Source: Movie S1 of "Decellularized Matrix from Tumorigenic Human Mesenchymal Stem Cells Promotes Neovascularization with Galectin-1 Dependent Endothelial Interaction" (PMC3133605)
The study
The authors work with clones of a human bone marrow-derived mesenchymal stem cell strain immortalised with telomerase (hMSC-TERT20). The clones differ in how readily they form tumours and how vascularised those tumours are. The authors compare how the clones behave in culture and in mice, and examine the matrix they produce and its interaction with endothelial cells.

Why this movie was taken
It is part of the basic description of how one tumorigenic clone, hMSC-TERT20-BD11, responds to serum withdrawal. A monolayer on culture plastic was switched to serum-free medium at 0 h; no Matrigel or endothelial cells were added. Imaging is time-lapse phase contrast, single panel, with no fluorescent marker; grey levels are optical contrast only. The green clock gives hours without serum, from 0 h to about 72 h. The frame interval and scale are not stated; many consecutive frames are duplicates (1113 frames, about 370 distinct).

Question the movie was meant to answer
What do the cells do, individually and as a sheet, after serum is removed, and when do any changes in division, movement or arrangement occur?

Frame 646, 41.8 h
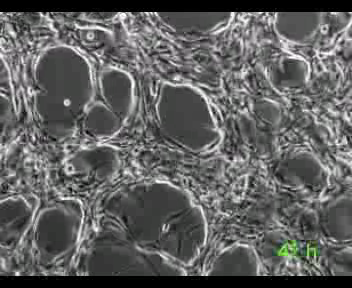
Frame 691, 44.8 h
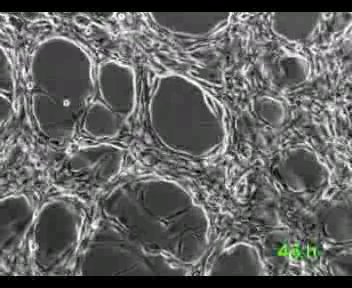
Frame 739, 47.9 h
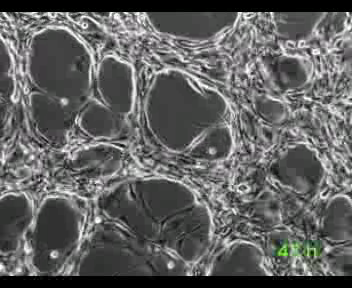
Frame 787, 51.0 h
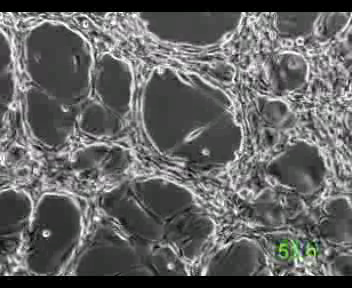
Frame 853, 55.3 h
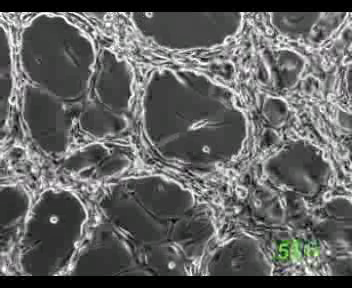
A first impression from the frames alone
Gap floors carry a film that wrinkles, so they are probably not bare plastic. Seen: fine lines cross the lower opening by 41.8 h. Short paired dark and bright folds appear in the left and central gaps from about 51-59 h. They multiply to 72 h as cells shorten and round. Many have no cell body at their ends and change length without moving like cells. Known: thin elastic films wrinkle under cell traction or when tension is lost. Inference: the sheet leaves behind a continuous matrix or membrane film that stays mechanically coupled to the retracting cells, so each gap acts as a natural traction sensor. This would matter for a study of this clone's matrix. Thin lamellae of very flat cells could look the same.

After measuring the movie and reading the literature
Many lines in the gaps are flat cells
Faint lines do appear in the gaps of this starved stem-cell sheet, but 6 of the 12 lines or line groups followed belong to thin cells or cell bridges (3 of them traced firmly) and the other 6 could not be identified, so the movie does not show that a wrinkling matrix film covers the floor.

What is missing comes first. Whether the gap floor carries matrix needs a stain, a decellularised dish or a cut; none exists for this movie, and there is no second movie. The film can therefore be neither shown nor excluded.

Lines in the gaps are real. In fixed boxes at compression keyframes, line-like structure rises from 0.155 to 0.61 of the central box between 59 and 72 h and from 0.014 to 0.38 of the top box between 56 and 72 h; the lower box shows no clear rise. The measure also counts cells. Lines in the lower opening begin by about 31-37 h, earlier than reported.

The argument for a film was that lines lack cell bodies and do not behave like cells. I followed twelve lines or line groups. Three are firmly cells. One in the left gap leaves the rim at 46-48 h and rounds up at 67-68 h. One in the small compartment goes from round cell to paired line to round cell between 56 and 63 h. The central bright line is a spindle bridging two rims until 58.3 h. Three more are probably cells or cell strands: the left arc, which carries a spindle body from 68.5 h, the lower partitions, and the hazy-gap lines. Six remain unidentified, so the reader's description holds for half of them.

Motion gives a mixed answer. In the central gap the bar, left arc and right arc move separately while the stage is steady. That argues against a passive sheet pulled by the rim, but some of these marks may be cells, so it does not test the floor. The best case for folds is a short pair beside the bridging cell that stays after the cell is gone; it then drifts about 20 px and fades within about two hours. Retraction residue or a small cell fragment would do this too. Abrupt onsets cannot be trusted, since floor change is 4.89 at keyframes and 1.09 elsewhere.

The source paper describes lamellipodia anchored in the gaps and cells migrating in, and Fig 1K shows a similar line. Its decellularised matrix lies in strands with largely featureless floors, and the authors call the rest culture plastic, though a very thin layer could escape phase contrast. My reading is that flat cells and cell bridges explain most lines, at 0.75; this is shown for three of twelve and inferred beyond that. A film acting as a traction sensor is not supported, and nothing new is claimed.

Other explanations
A. Continuous wrinkling film. For: 6 of 12 lines have no identified body; short lines lie beside a cell that is pulling and stay when it goes, as folds might; BD11 makes abundant matrix. Against: the clearest folds are cells; that pair drifts about 20 px and fades; Fig 5I, decellularised matrix after 3 days of starvation, has strands and largely featureless floors, and the authors write that endothelial cells preferred the matrix to 'culture plastic'. Detergent loss or low contrast could hide a thin film. As main cause 0.05; some contribution 0.12. 
B. Retraction fibres, membrane residue or matrix tracks. Fits the pair left by the bridging cell, though its drift suggests a moving object. Some contribution 0.35. 
C. Compression ghosts. Fit square-ended, static faint marks and abrupt onsets, not the traced cells. Some contribution 0.4. 
D. Scratches in plastic. Fig 1K has diagonal streaks on the floor, but movie lines appear late and many move. 0.03. 
A-D are contributions to a minority and can coexist.

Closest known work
PMC3133605 (opened, source): same movie; already reports sprouts, lamellipodia and cells entering lacunae, the explanation favoured here. What is added is only line-by-line tracing showing that 3 of 12 apparent folds are certainly cells; no new phenomenon. PMC9915997 (opened at search passages): fibroblasts wrinkle a supplied collagen membrane over collagen stroma and form networks, contractility needed; here the substrate is plastic and no film is shown. PMC9010416 (abstract only): wrinkles under cells on a special substrate. PMC9786993 (abstract only): retraction fibres, a candidate for leftover lines.

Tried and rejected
Whole-frame gap mask with ridge fraction: selected bland sheet at early times (0.16-0.30 of the frame at 0-8 h, before gaps); replaced by fixed boxes. Dots as floor strain markers: the central dot rides on the bar and the lower dot does not move, so no strain field could be measured. Patch matching of the faint left pair falls to 0.49 once, and matching of the left arc starts on one line and may end on another (0.75-0.86). My first claim that most lines had been shown to be cells was narrowed to 6 of 12 after counting. Eight literature searches found no report of such a film in these cultures; titles and abstracts only, weak evidence.

